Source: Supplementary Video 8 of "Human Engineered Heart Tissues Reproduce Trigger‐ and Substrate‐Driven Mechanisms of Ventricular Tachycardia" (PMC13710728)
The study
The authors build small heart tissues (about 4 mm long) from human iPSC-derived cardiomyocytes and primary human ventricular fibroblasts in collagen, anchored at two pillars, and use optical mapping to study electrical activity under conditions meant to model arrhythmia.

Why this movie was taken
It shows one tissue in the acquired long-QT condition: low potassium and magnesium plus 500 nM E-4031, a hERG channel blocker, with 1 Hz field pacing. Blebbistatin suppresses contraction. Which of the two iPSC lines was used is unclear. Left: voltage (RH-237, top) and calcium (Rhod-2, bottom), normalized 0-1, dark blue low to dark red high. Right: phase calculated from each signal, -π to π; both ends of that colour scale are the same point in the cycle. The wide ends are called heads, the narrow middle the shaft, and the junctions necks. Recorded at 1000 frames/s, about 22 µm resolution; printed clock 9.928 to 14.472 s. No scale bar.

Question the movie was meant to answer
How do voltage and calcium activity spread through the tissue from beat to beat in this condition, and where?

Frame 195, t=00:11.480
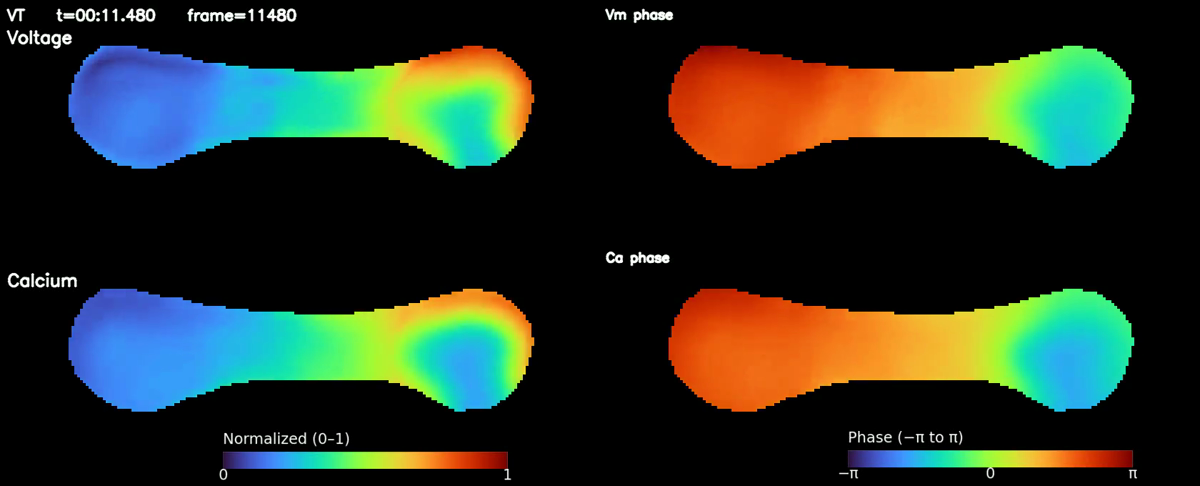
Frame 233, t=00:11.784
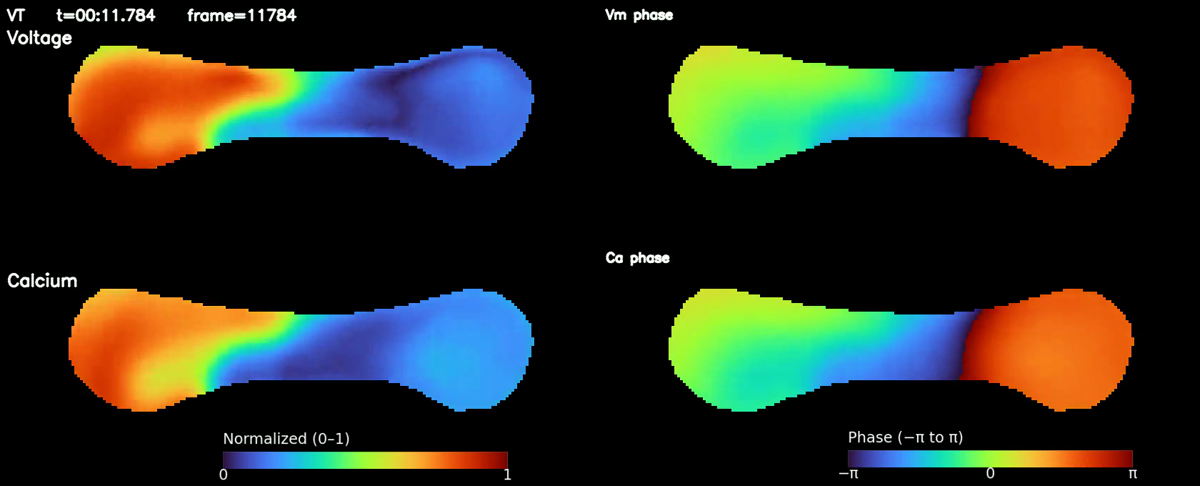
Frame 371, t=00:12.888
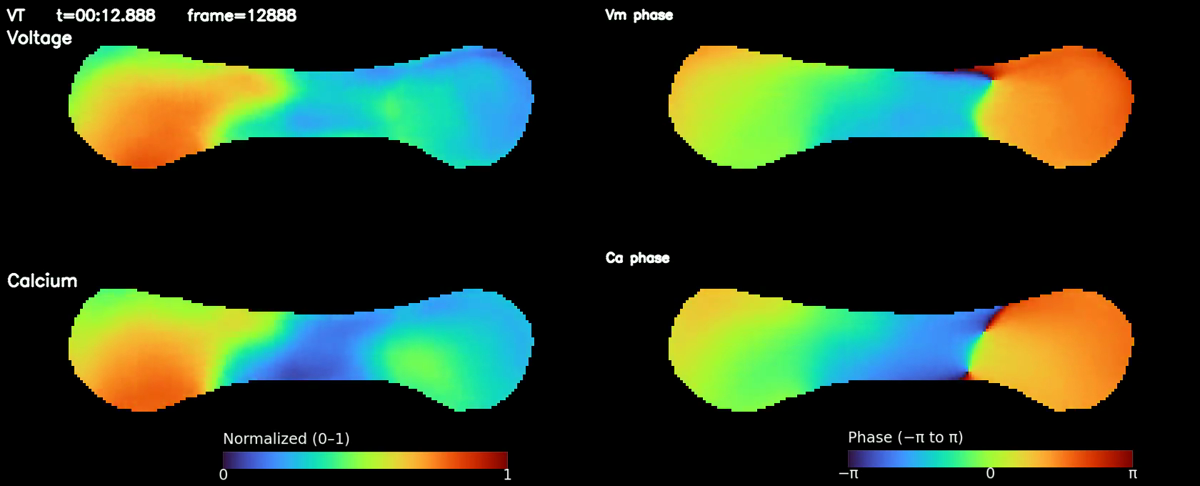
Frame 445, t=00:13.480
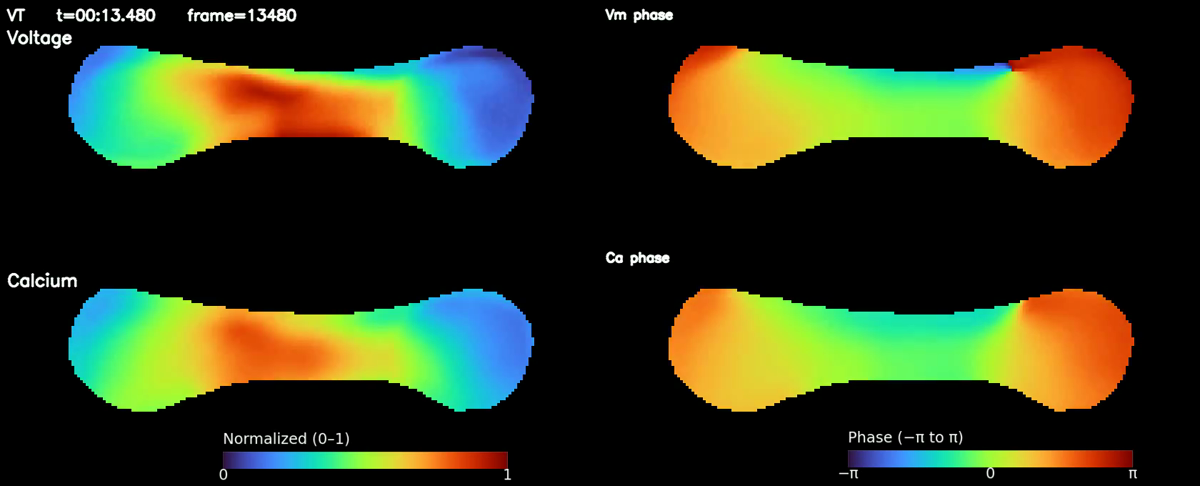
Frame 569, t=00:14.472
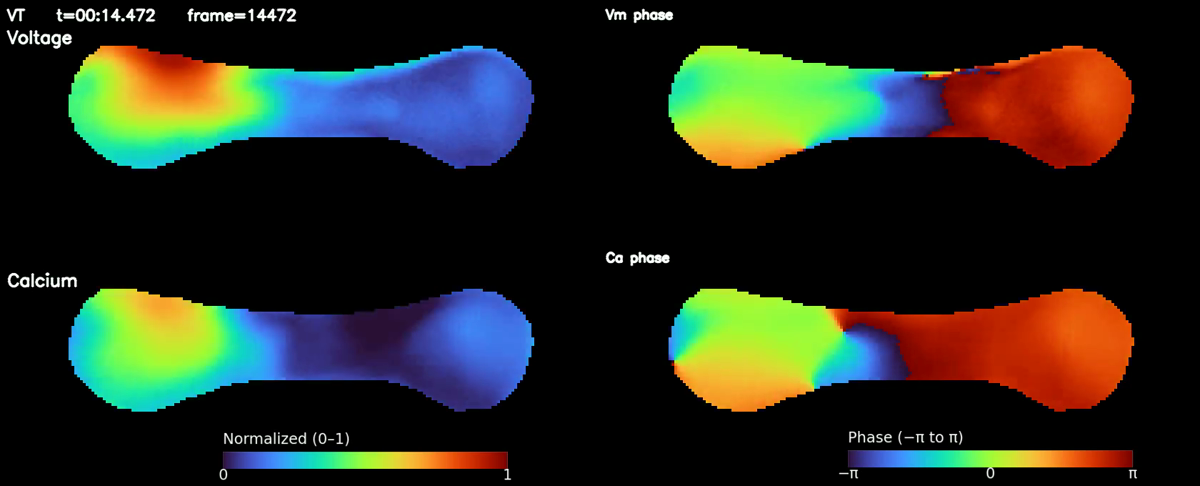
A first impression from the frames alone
A possible second early-firing site on the opposite margin near the first neck. Frames: at frame 487 cells on this margin are brighter in voltage than the adjacent core, and calcium shows a patch there separated by lower calcium from the wave at the outer end. Voltage phase is also more advanced at this patch than in part of the tissue between it and the rim wave. At frame 471 the same edge already shows the start of a new phase cycle. At frame 536, about 390 ms later, the weak depolarization described in the last note appears at essentially the same place. Inference: one site firing early twice suggests a local focus, a hidden route or repeated re-excitation from the shaft, rather than one accidental weak wave. The notes describe the frame-487 activity only as part of the rotating wave.

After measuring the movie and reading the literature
Heart-tissue wave skips ahead along one edge
In one small heart tissue under long-QT conditions, a spot on the lower edge near the left neck fired ahead of the edge leading to it in the last four of nine beats as the rhythm quickened, probably because the incoming wave reached it by a weakened or hidden path, although a separate trigger is not ruled out.

Limits first. This is one tissue, and the patch is isolated in two beats. The cause is untested, because only one surface was imaged. Main Fig. 6 could not be opened.

Each beat enters the left head at the upper left, sweeps the left tip and turns along the lower margin toward the neck. The first reader suspected a second early site on that margin. It is seen: at frames 479-484, and again at 533-540, a patch beside the neck brightens with darker tissue between it and the rim wave. A detector confirms beat 18 in voltage and calcium, about 0.3 mm from tissue already rising; it misses slow beat 19, which first-crossing maps isolate.

The lead develops gradually. Patch and neighbouring margin fire together in the first four beats; the patch then leads by more than a frame in 4 of 9, in both signals. Voltage differences are +6, +4, +3, +3, -7, -23, -18, -53, -91 ms. The patch fires once per tip activation throughout, with voltage lag growing from 55 to 111 ms overall.

I read this as one wave that weakens or leaves the imaged layer, recovers at the neck margin and fills the gap backwards (about 65%). The weak foot of the beat-18 upstroke passes in order from tip to neck. The gap carries a partial signal, 0.21 in voltage and 0.154 in calcium at frame 482, where a blur model predicts almost none.

Several results went against this reading or limit it. Patch and tip intervals correlate at 0.99, but mainly because both shorten; with a curved trend removed, r falls to 0.47-0.49 on eight intervals. So a triggered focus (about 20%) stays open, and the paper does report EADs before the rotors and, in another tissue, EAD-driven bifocal activation. The gap repolarised slightly before the patch. In beat 18 isolation is one frame at a +0.15 threshold. In beat 19 calcium is timed before voltage. The frame-471 remark was wrong: phase only wraps there.

The control shows whole-tissue field capture only; Video 6 has no lower-neck patch among its voltage hits. Three other movies were not testable.

The paper's text describes a left-head rotor and slow upstrokes near the neck, not this patch. Rate-dependent regional block in patterned hiPSC sheets (PMC6610482) and layer breakthroughs (PMC7047215) are known. What remains is one measured case, and an untested caution that part of the left rotor may be two waves meeting.

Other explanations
1. Local focus or triggered activity (about 20%, raised). For: isolated start, outward spread, same place twice; the paper finds EADs before the rotors, and its Fig. S8, in a different tissue, maps EAD-driven left-head activation colliding with the other wave; detrended coupling to the tip is weak. Against: 1:1 with the tip in 9 of 9 beats, simultaneous with its neighbour in the first four, beat-18 foot ordered from tip. A focus triggered by or entrained to the incoming wave is not excluded, especially in weak beat 19.

2. Re-excitation from the previous shaft wave (about 6%). Against: delay from the preceding shaft activation is not fixed, 541 to 287 ms (V), although a changing delay alone does not exclude it. For: thin bright V lines on the lower shaft edge, not matched in calcium.

3. Artefact: motion, edge normalisation, compression (about 6%). Against: V, Ca and both phase panels agree, graded change over beats, blur excluded for beat 18. For: abrupt whole-area changes between 480-481 and 534-535, reversed V-Ca order in beat 19.

4. Field-pacing edge response (about 3%). Against: events 54 frames apart, stimuli 125 (a check control).

5. Ordinary smooth rim rotation: rejected for the main upstroke, true for the weak foot.

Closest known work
PMC6610482 (opened passages), nearest by cells and rate dependence: atrial-like hiPSC monolayers with a narrow-to-wide isthmus; faster pacing gives conduction delay, then regional 'crab claw-like' block, then mixed block distal to the transition; fibroblasts worsen it. Same: rate-dependent local conduction failure at a width change in human iPSC cells. Differs: flat, atrial, paced from the narrow side; the passages read show no isolated site activating ahead of the tissue leading to it.
PMC7047215 (opened passages), nearest by mechanism: a breakthrough is a wave that appears in one layer and cannot be related to waves in that layer; modelled with fibrosis and shown in a patient with simultaneous two-sided mapping. Differs: atria, and both layers are seen; here only one side is.
PMC13710728 (source, opened): same movie, patch not described in what I read.
Abstract openings only, not opened: PMC4886689 (passive current across scar), PMC5874259 and PMC3904970 (source-sink block).
Left as new: the beat-by-beat growth of a distal lead in one human engineered tissue, V and Ca together.

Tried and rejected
Blur as source of the beat-18 bridging signal: rejected; for beat 19 in V the model is less decisive (0.114 observed v 0.038-0.039). Detrended coupling to the tip: inconclusive, so the first claim that interval matching argues strongly against a focus was weakened. Surface route through the head interior: in beat 18 the interior fires later. Refractory gap: gap recovered first. Frame-471 early site: phase wrap. Video 6 voltage hits inspected: upper-left entries at 73, 193 and 405, right-neck front 188, upper-shaft 265, left-end onset 341; none is a lower-neck patch. Detector insensitive to slow weak events (misses beat 19). Main figures not openable.

